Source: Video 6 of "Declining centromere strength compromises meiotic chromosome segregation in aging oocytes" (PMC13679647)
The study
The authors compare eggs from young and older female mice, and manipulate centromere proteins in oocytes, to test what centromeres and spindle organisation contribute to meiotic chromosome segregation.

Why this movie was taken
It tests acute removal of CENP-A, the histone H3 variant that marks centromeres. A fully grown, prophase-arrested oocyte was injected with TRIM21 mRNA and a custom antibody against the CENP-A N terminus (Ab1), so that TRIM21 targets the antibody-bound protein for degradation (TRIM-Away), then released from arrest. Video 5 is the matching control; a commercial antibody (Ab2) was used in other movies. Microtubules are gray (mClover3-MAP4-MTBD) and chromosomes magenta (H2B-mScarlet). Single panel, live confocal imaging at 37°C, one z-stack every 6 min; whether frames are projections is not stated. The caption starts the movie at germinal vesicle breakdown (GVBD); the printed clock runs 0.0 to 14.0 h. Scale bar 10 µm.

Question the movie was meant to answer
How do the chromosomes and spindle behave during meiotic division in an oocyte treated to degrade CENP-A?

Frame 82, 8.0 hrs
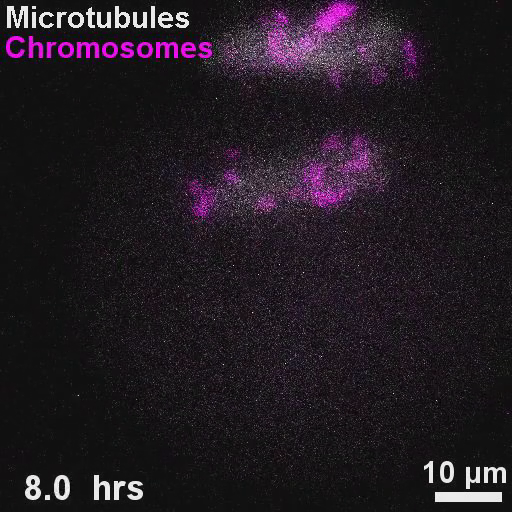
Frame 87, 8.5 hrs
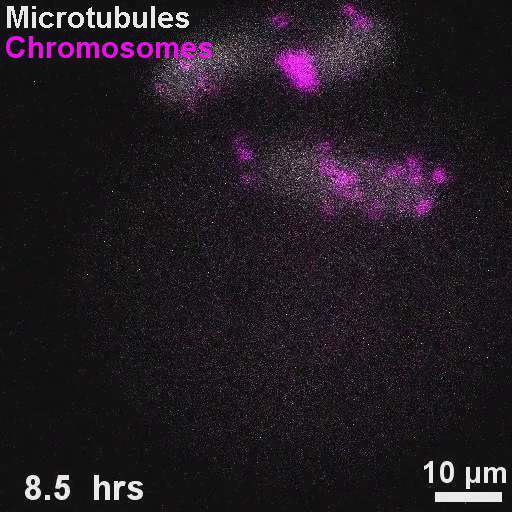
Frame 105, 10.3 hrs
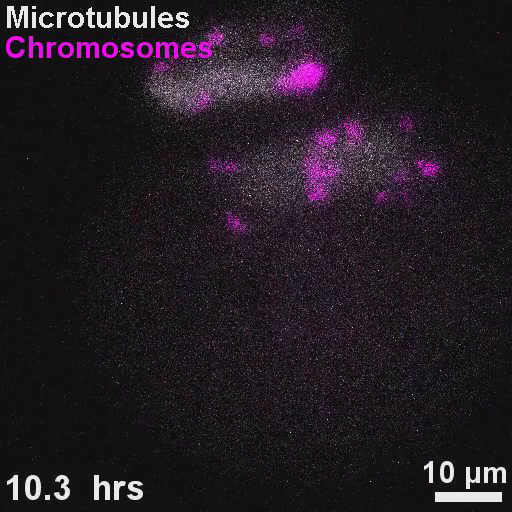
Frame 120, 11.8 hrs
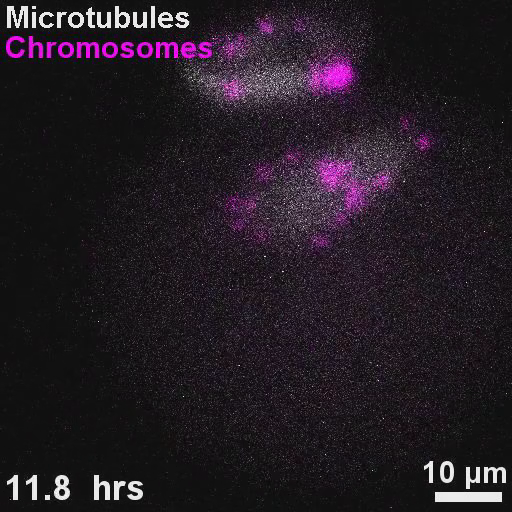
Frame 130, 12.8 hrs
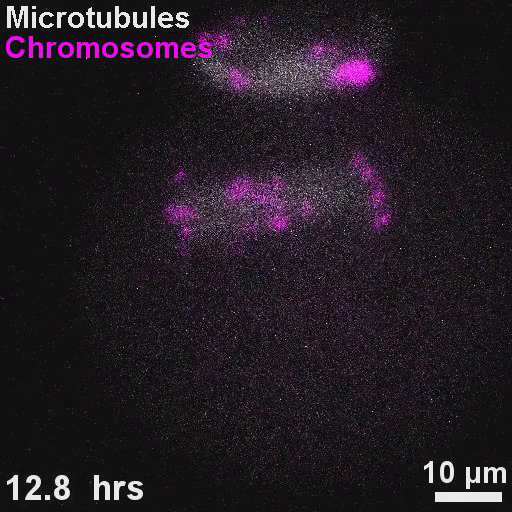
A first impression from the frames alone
Meiosis II chromosomes never hold a plate and repeatedly gather at the equator and scatter toward the poles. Frames: partial central groups form (about 9.1 h, 10.3-10.8 h, 12.0 h, then off-centre at 13.8 h) and loosen or shrink again (about 9.5 h, 11.3-11.5 h, 12.8 h), while the bipolar microtubule array persists. The earlier notes report that the matching control keeps a compact meiosis II plate. Known: cytostatic factor normally holds the egg at metaphase II without fertilization, so sustained scatter is not an ordinary anaphase II. Inference: either kinetochores weakened by CENP-A loss attach, lose and remake attachments, or sister chromatids separated early and wander between poles. The repeated gathering could mean biorientation is possible but not durable. Whether the cycles have a regular rhythm is unknown, and tilt adds noise.

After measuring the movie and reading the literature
Egg chromosomes never line up, gather then scatter
In one mouse egg treated to destroy a centromere-marking protein, the chromosomes of the second division never settle into a plate but drift together and apart for over six hours; a second treated egg does the same, while two control eggs keep a tight plate.

What is untested comes first: nothing in these movies shows kinetochores, attachments or sister pairing, so the cause is inference. What is seen is clear in few cells: 2 of 2 readable strongly depleted eggs scatter and regather, and 2 of 2 controls hold a plate.

A normal mouse egg aligns its meiosis II chromosomes within about 70 minutes and keeps them within about 2 um of the equator. The egg in Video 6 does not. From 7.7 to 14.0 h a median 39% of its chromosome signal lies in the central quarter of the spindle and 36% near the poles; controls in Videos 5 and 3 have 66% and 77% at the centre and practically none at the poles. It reaches a control-like band in 1 of 65 frames.

The scatter reverses. Chromosomes gather near 9.8, 10.8 and 12.1-12.6 h and spread near 9.0, 11.6 and 13.0 h. The first reader's 9.1 h group is in fact a scattered moment. There are five large swings, against one slow drift in each control, and no detectable rhythm. One measurement cuts against a simple reading: the projected spindle is longer when chromosomes are spread, and length explains half of the variation. Yet all five swings survive its removal, and total chromosome signal varies by only 6%.

Video 4, made with another antibody, swings between 0.12 and 0.65 at the centre. Video 9 has no compact plate, but lacks a spindle label. Video 16, partly depleted, shows a compact group in a spindle perhaps seen end-on, so it gives no support.

The likeliest cause is kinetochores too weak to hold attachment: depletion lowers CENP-C, disturbs meiosis I alignment and is partly rescued by CENP-C, with REC8 unchanged at metaphase I. Early sister separation remains a serious rival. The same laboratory showed that CENP-A loss in arrested eggs scatters chromatids and that loose chromatids can return to the equator. Spot brightness fits a mixture of pairs and single chromatids.

The source paper measures meiosis I only; the text and legends read do not describe this. Its figure images could not be opened, and Table S1 holds primers. Because meiosis II scatter after CENP-A loss is published, this is a new case of a known kind. What remains new is that no stable plate forms after earlier depletion, and that the scatter reverses. Tracking centromeres in 3D would decide it.

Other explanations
1. Premature separation of sister chromatids, which then wander (about 0.3 as main cause; likely contributor). For: CENP-A TRIM-Away in arrested metaphase II eggs scatters chromatids, read by the same lab as possible cohesion failure; dispersed chromatids after partial Rec8 loss often return to the equator, so reversal does not exclude it. Isolated pole spots carry 0.26-0.88 (10-90%), median 0.50, of a bivalent's intensity, wider than bivalents; pairs should give 0.5 and single chromatids 0.25: a mixture fits. Against: REC8 unchanged at metaphase I.
2. Meiosis I errors gave the egg a faulty chromosome set (about 0.1). The egg total of 0.495 argues only against a gross imbalance.
3. Tilt, focus or display as main cause (about 0.05). Length explains 49% of variance, but the swings survive its removal and total signal is steady.
4. Ordinary prometaphase II or anaphase II (below 0.03). Normal congression takes 70 +/- 20 min, plate within 1.9 um of the equator.
5. Injection, culture or light damage (about 0.05). Controls make plates, but the v5 group I take to be the polar body is disordered too; egg identity there is inferred from position and cytoplasm.

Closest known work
Nearest: PMC12618256 (Leem et al. 2025, same lab; passages opened). About 30% CENP-A loss by TRIM-Away in already arrested metaphase II eggs scatters chromatids, amplified by REC8 loss. Same: CENP-A loss scatters meiosis II chromosomes, filmed live. Different: depletion there followed plate formation and the result is scatter volume, read as sister separation. Left as new: with depletion before meiosis I no stable plate forms, and the scatter reverses repeatedly (2 of 2 readable eggs).
PMC9858517 (Dunkley and Mogessie 2023; passages opened): after partial Rec8 loss about 62% of misaligned chromatids return to the equator. Same: reversible scatter in meiosis II. Different: cohesin, not CENP-A.
PMC6680117 (2019; passages opened): normal meiosis II congression and plate; a reference, no such reversals in the passages read.
PMC5342138 (Spc24) and PMC5058671 (Zfp207): abstracts only; misalignment after weakening kinetochores.
PMC13679647 (source; opened): meiosis I phenotype only.

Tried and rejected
Automatic tracking jumped to the polar body in v4 (55 px step); its numbers were discarded, replaced by hand-seeded tracking with frames 110-121 dropped. Periodicity: rejected, p 0.66-0.76. Tilt: length explains 49% of the central fraction, but 5 of 5 swings survive its removal; controls keep 0. Spot brightness as a single-chromatid test: undecided. Two-cluster analysis of v9: crude, groups merge late. v16: axial measures meaningless in a round projection. One script failed on a missing module; figure image not available.

